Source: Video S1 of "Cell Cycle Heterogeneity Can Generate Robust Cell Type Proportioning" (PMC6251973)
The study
The authors ask whether a growing amoeba's cell cycle position is related to the cell type it later becomes, using live imaging, single-cell RNA sequencing and modelling.

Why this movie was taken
It is an example of the low-density growth and differentiation assay, in which single cells are tracked by hand. AX3 (wild-type background) amoebae carrying cell-type reporters are filmed in HL5 growth medium for 12-14 h. The medium is then removed, the cells are washed twice, and conditioned medium plus 10 nM DIF-1 (a differentiation-inducing signal) is added; filming continues for 16-20 h. The stated rate is one image every 5 min; no clock or scale bar is visible in the frames supplied. Most of the movie is expected to be greyscale transmitted light, with a final fluorescence image to read the reporters. The text describes pspA-GFP (green, prespore) with prestalk cells unlabelled, but the last frame has green and red. Red may be a prestalk reporter such as ecmAO-RFP; the exact strain is not stated. Single panel.

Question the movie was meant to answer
When does each cell last divide before the medium change, and which reporter, if any, does it show at the end?

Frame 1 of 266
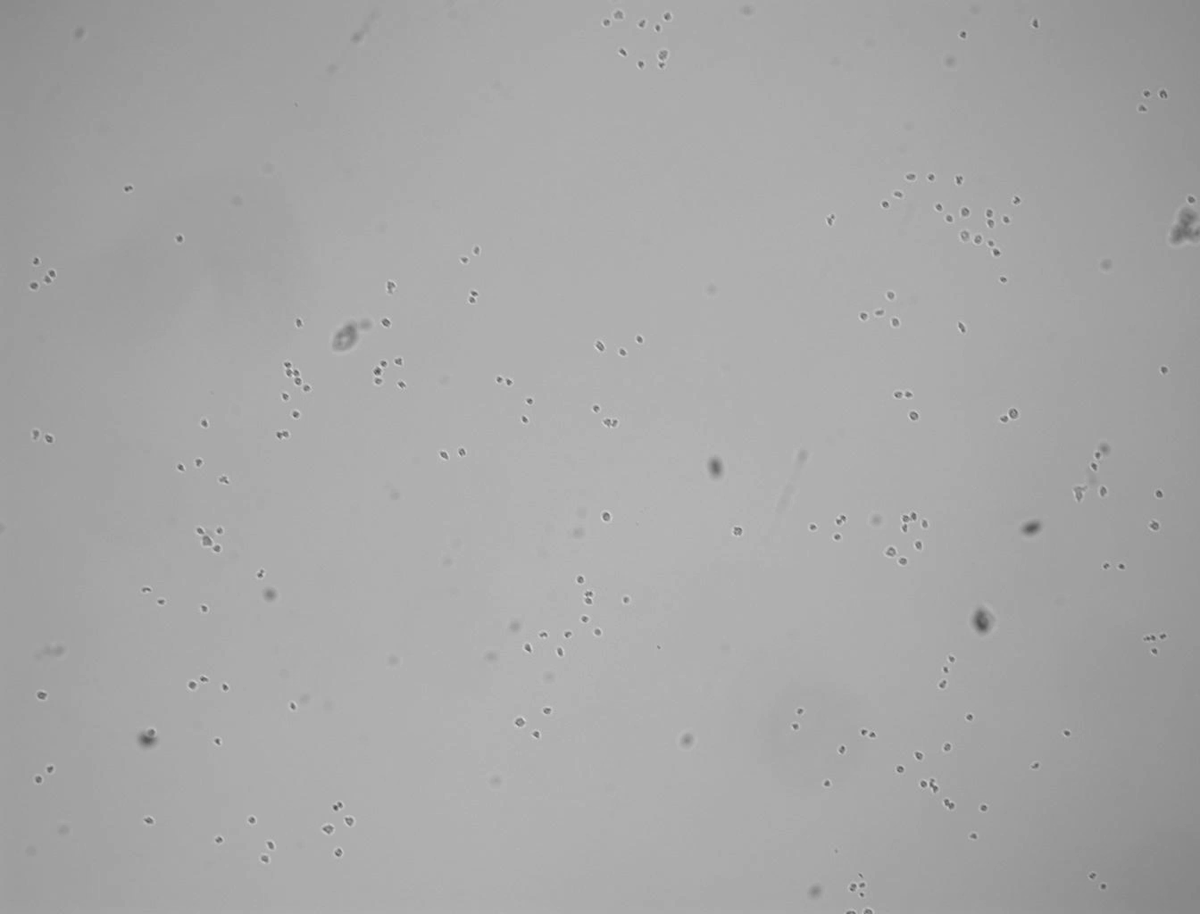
These are vegetative Dictyostelium amoebae, each an independent cell that has yet to choose a fate. In HL5, axenic strains such as AX3 are known to feed by macropinocytosis, gulping medium through actin-driven ruffles, and to divide roughly every 8-12 h. Their cycle has little or no G1: S phase follows mitosis closely and a long G2 fills most of the remainder. Starvation normally stops growth and draws cells together by cAMP signalling into a mound, where prespore cells express pspA and prestalk cells respond to DIF-1. Here the cells are sparse, so conditioned medium and DIF-1 will supply the signals while each cell's division history stays traceable. The experiment can then ask whether time since last division biases fate.

At this point the population should be growing in HL5. The cells lie singly, in pairs and in loose groups with wide empty ground between them, and there are no streams or mounds. Most are compact, while a few have irregular, protruding outlines that suggest active cortical actin. Larger single cells beside small, touching pairs would fit an unsynchronised population, the pairs probably being recent sisters, though chance contact could also produce them. Transmitted light shows neither cycle phase nor reporter state.

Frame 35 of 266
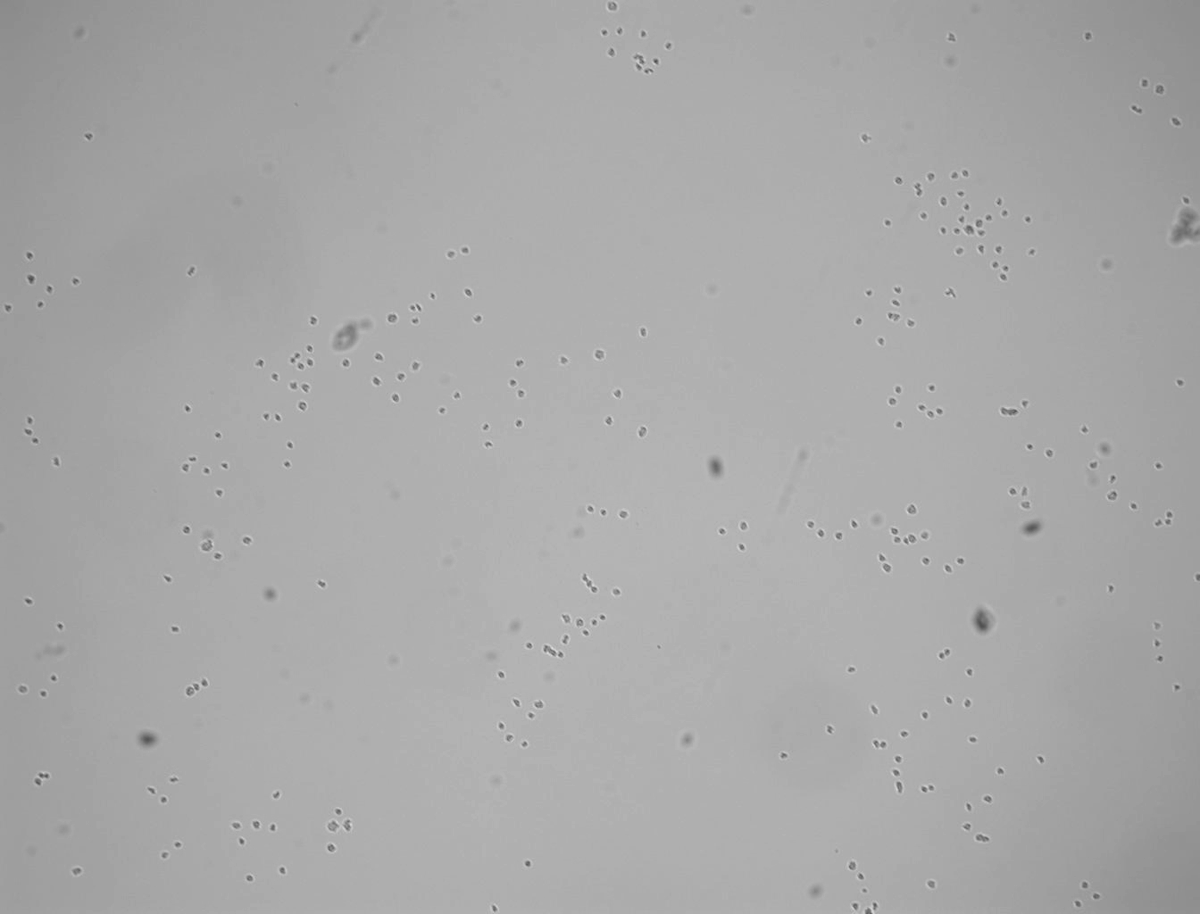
The amoebae are proliferating without synchrony and crawling slowly. Over about 2.5-2.8 h the field gains about 40% more cells, most clearly within existing groups. Division explains this, because isolated cells can be seen to round up, pinch into a dumbbell and come apart as two daughters within about 5-10 min. The daughters then wander short distances in no shared direction, so families stay loosely together and traceable, with no sign of aggregation. Arrivals across the edges are few.

Two unusually large cells on the right show that size has more than one meaning. A big round cell stays whole for about half the interval, then is replaced by a tight cluster of several small cells. A large, irregular, migrating cell stays whole for longer, rounds up, and within about 10 min is three compact cells. Successive divisions that close together are unlikely, so both were probably multinucleate and split by multi-way cytokinesis; in other work, multinucleate Dictyostelium divide through several unilateral furrows (PMC7349700). Large size therefore need not mean late G2, and such lineages would complicate scoring of the last division.

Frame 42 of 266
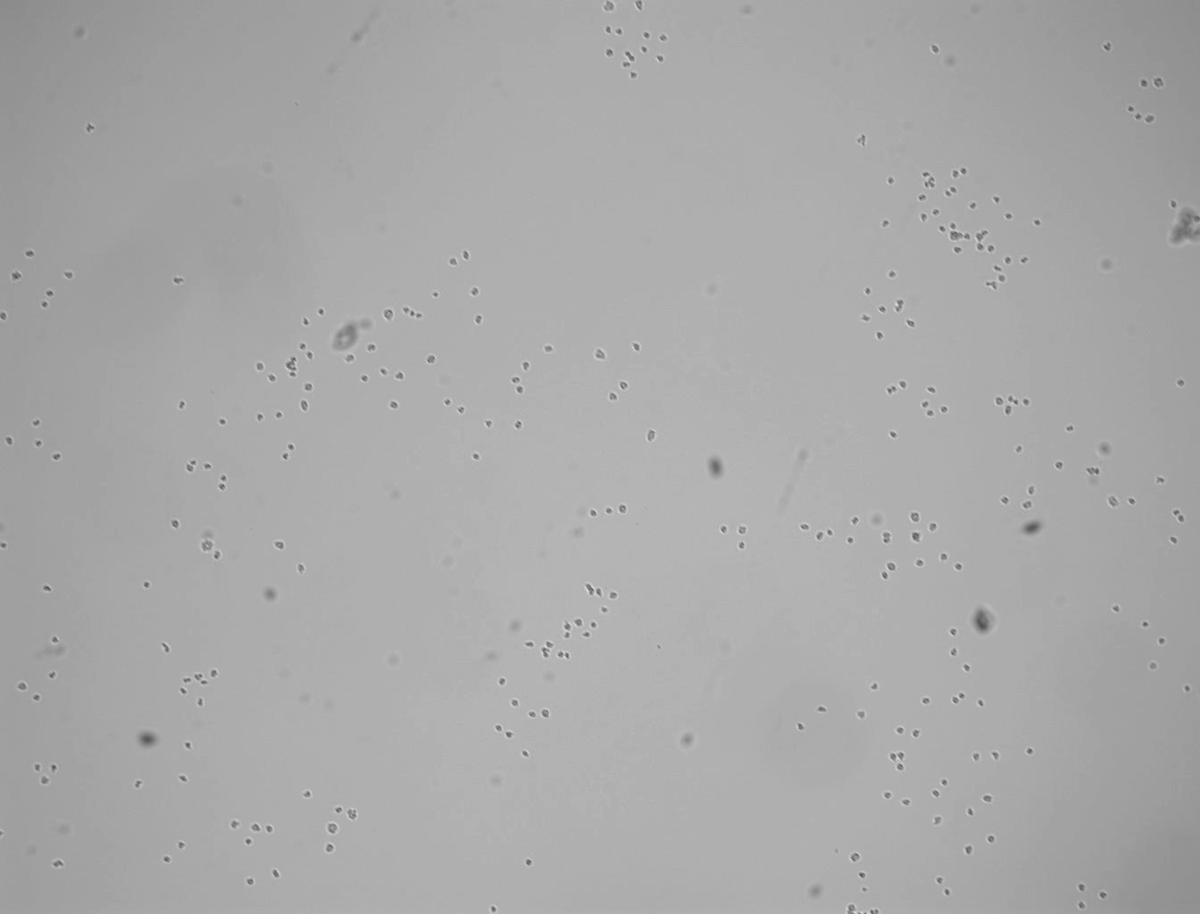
The population is still growing: some cells complete division and their daughters crawl apart while neighbours remain in interphase. The clearest gain is in the lower-left family, where a compact trio that included a larger cell becomes about six separate cells. No obvious outside arrivals account for it. Either several relatives divided close together, or the larger cell was multinucleate and split several ways; unlabelled nuclei leave this open. On the right, two elongated groups, one higher and one lower, resolve into small separate cells, as expected if cortical contraction and traction are finishing cytokinesis or pulling touching daughters apart.

Other large cells, including two in the centre, stay whole, again showing that size alone does not predict imminent division. Near them, two separate cells move close together without any local gain in number, so a close pair is not proof of recent sisterhood. Movement remains short and uncoordinated, with no sign of streaming; a near-duplicate frame makes exact rates uncertain.

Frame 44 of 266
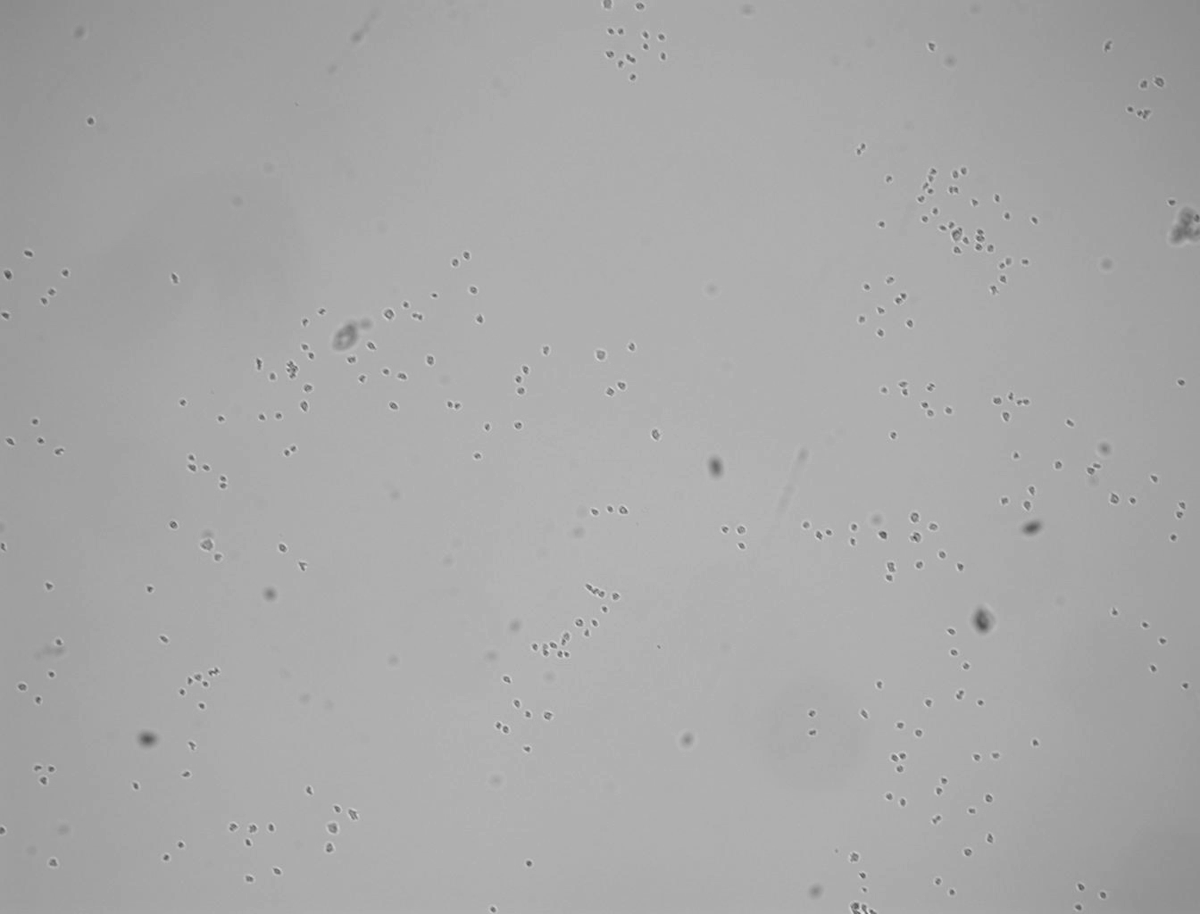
The amoebae are still growing as separate cells, and this short step mostly shows how motility rearranges families while division continues at a low rate. In the lower-right family, a cell that had rounded up is now pinched into a dumbbell, as expected for cytokinesis caught in progress. Most other cells move about one body diameter or less, with neighbours heading different ways, and several swap between compact and angular outlines. This fits random actin-driven crawling and membrane ruffling during feeding.

In the dense upper-right family, a tight clump opens into separate cells, and a small irregular body just outside it becomes two touching parts. That could be late cytokinesis or two existing sisters separating. In the central family, two touching cells shift toward the lower subgroup, with no clear gain in number. Elsewhere two separated cells draw together, so contacts form and break even in growth medium. In the row to the right of centre, what looked like a touching pair now appears as one dark, compact body, probably through overlap or rounding; fusion cannot be inferred.

The large central cells remain undivided. The intervening frame repeats the earlier one, so all this movement belongs to a single imaging interval.

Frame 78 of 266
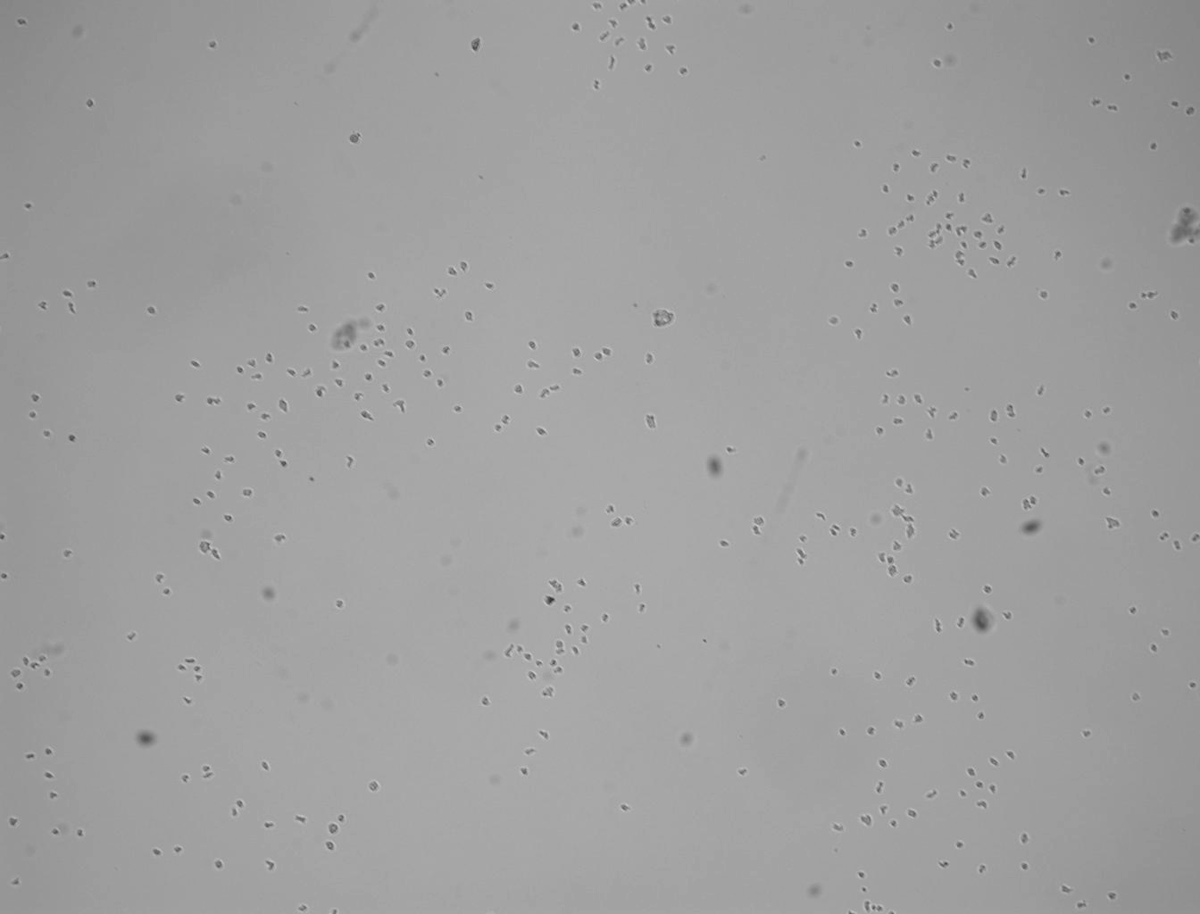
The amoebae first continue slow, unsynchronised growth, then are abruptly disturbed about three-quarters of the way through the interval. Before that, numbers rise by about a tenth and families spread locally; by the end the large round cell in the upper central group is replaced by smaller cells, probably after division, while the one below it stays whole. Then, from one frame to the next, cells across the whole field change from compact to spread, lobed and ruffled outlines, and settle over the following frames into angular or elongated ones. A large clumped body and several isolated bodies also land on ground that was empty.

Division or crawling cannot explain such simultaneous changes. Probably this is the medium exchange: fluid flow carries in loose material, and a sudden change of medium makes cells protrude and respread. The whole field also shifts slightly at the same moment, as handling of the dish would cause. It comes at about 5-6 h at the stated rate, before the stated 12-14 h. The growth itself favours that rate: cells have multiplied about 1.7-fold since the start, or about three-quarters of a doubling, which takes about 6 h at the authors' average cycle of 8.3 h. The growth phase shown here is therefore probably shortened.

The tight ring of cells in the upper-right family also opens, and no streams form. If this is the exchange, newly arrived cells lack a traceable division history.

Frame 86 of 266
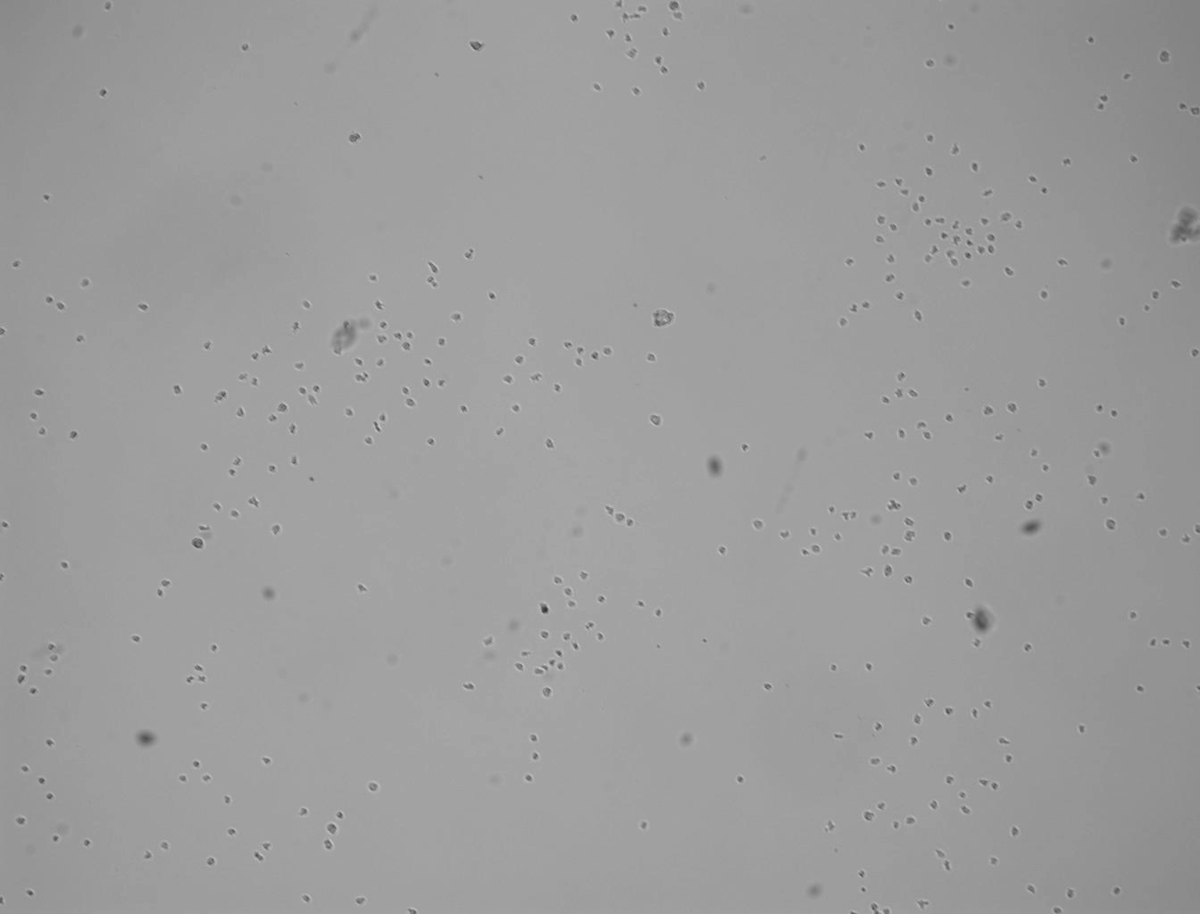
The amoebae are settling after the abrupt disturbance, and they stay attached and motile. Many that were angular or elongated become more compact and rounded over several frames; the larger cell right of centre, for instance, becomes smoothly round. An acute cortical response to flow or changed osmolarity that is now relaxing would explain this, and it still fits a medium exchange. Altered macropinocytosis is possible but cannot be read from outline alone.

Cells crawl roughly one to a few body diameters in varied directions, loosening families without streaming or clumping, so most histories should remain traceable. I see no clear rise in number, but about 40 min is too short, given the length of a cell cycle, to say growth has stopped.

The newly landed bodies are of two kinds. The large clump keeps exactly the same outline and place, so it is probably debris or dead cells. The dark bodies near the top left also stay put, but their outlines change from frame to frame, so they are probably live, attached cells that arrived without a known division history.

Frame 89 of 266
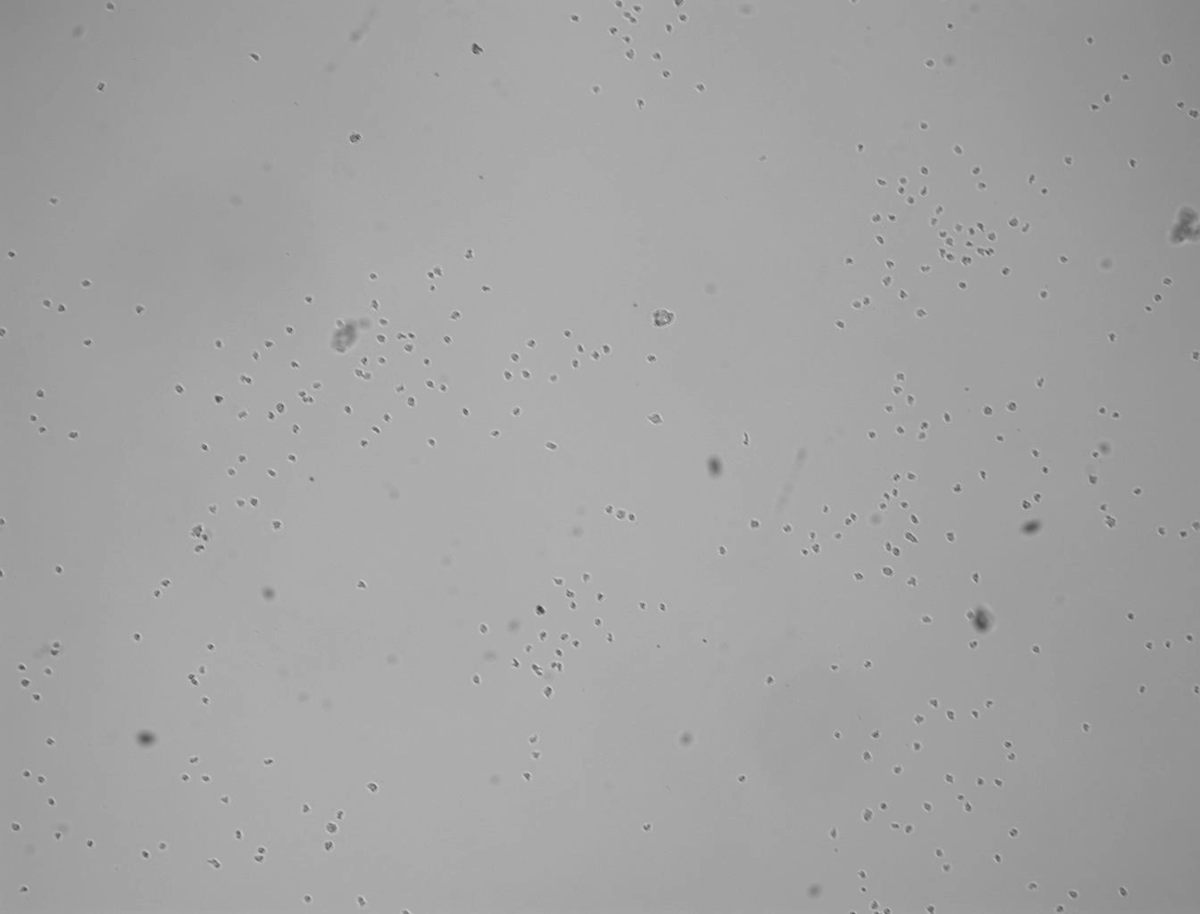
The amoebae remain attached and motile about 15 min later, and the large cell at the lower-left edge of the upper-left family shows how strongly shape can change without division. It was dark and smoothly rounded; it now spreads into a lobed, ragged outline but remains one large body, while a small neighbour lies against it and another stands just below. Rounding followed by respreading would be expected before and after mitosis, but no pair of daughters emerges, so this is more likely a change in cortical tension and protrusion as the cell recovers from the disturbance. A cell of this size may be multinucleate, which the outline cannot show. Its last division therefore cannot be placed after the disturbance.

Elsewhere, rearrangement dominates. In the family right of centre, an angular clump opens into separate cells, while most neighbours crawl about a body diameter or less in mixed directions. Recovery is not a one-way return to roundness: some cells that had rounded now extend points again, and a few isolated cells elongate, consistent with renewed protrusion. I see no streaming and no gain in number.

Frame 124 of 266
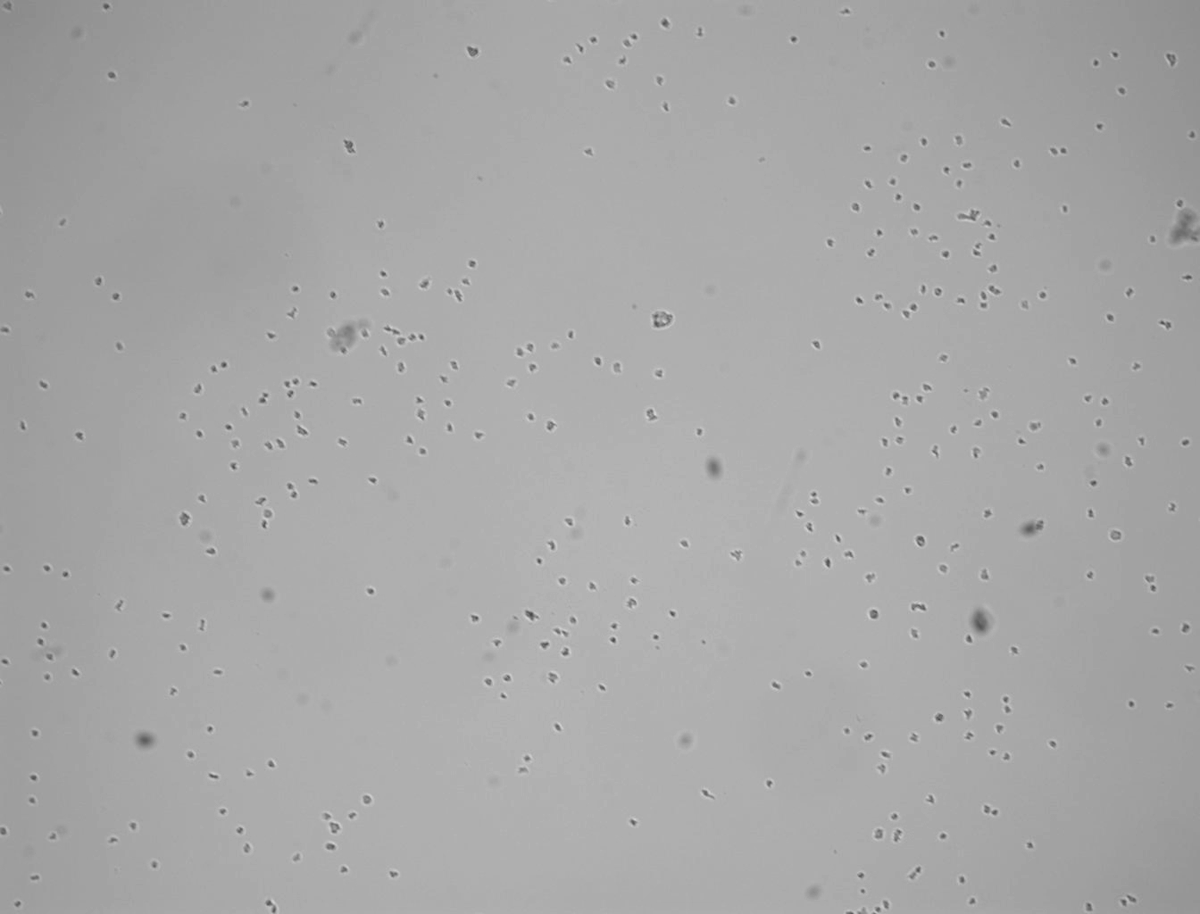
The amoebae keep crawling, but the population has stopped expanding. Over about 2.5-2.9 h there is no net gain in cells, whereas a similar interval early on added about 40% more. The clean rounding, dumbbell and separation of single cells that was common during growth is now almost absent, so this is a real halt in division rather than growth hidden by cells leaving the field. It fits a medium exchange that removed nutrients: in other work, starvation arrests division through a shift in nutrient sensing (PMC8606421).

Motility is undirected and somewhat brisker than in growth, with cells moving roughly a third farther between images. The dense core of the upper-right family opens into scattered cells, and other families mix at their margins. Brief contacts come and go, including a short chain in the upper-right family and a two-lobed body right of centre. Neither amounts to streaming.

The large cell at the lower-left edge of the upper-left family remains whole and alternates between compact and lobed outlines, which confirms that its earlier rounding did not lead to division. The faint body beside it is unchanged and is probably debris.

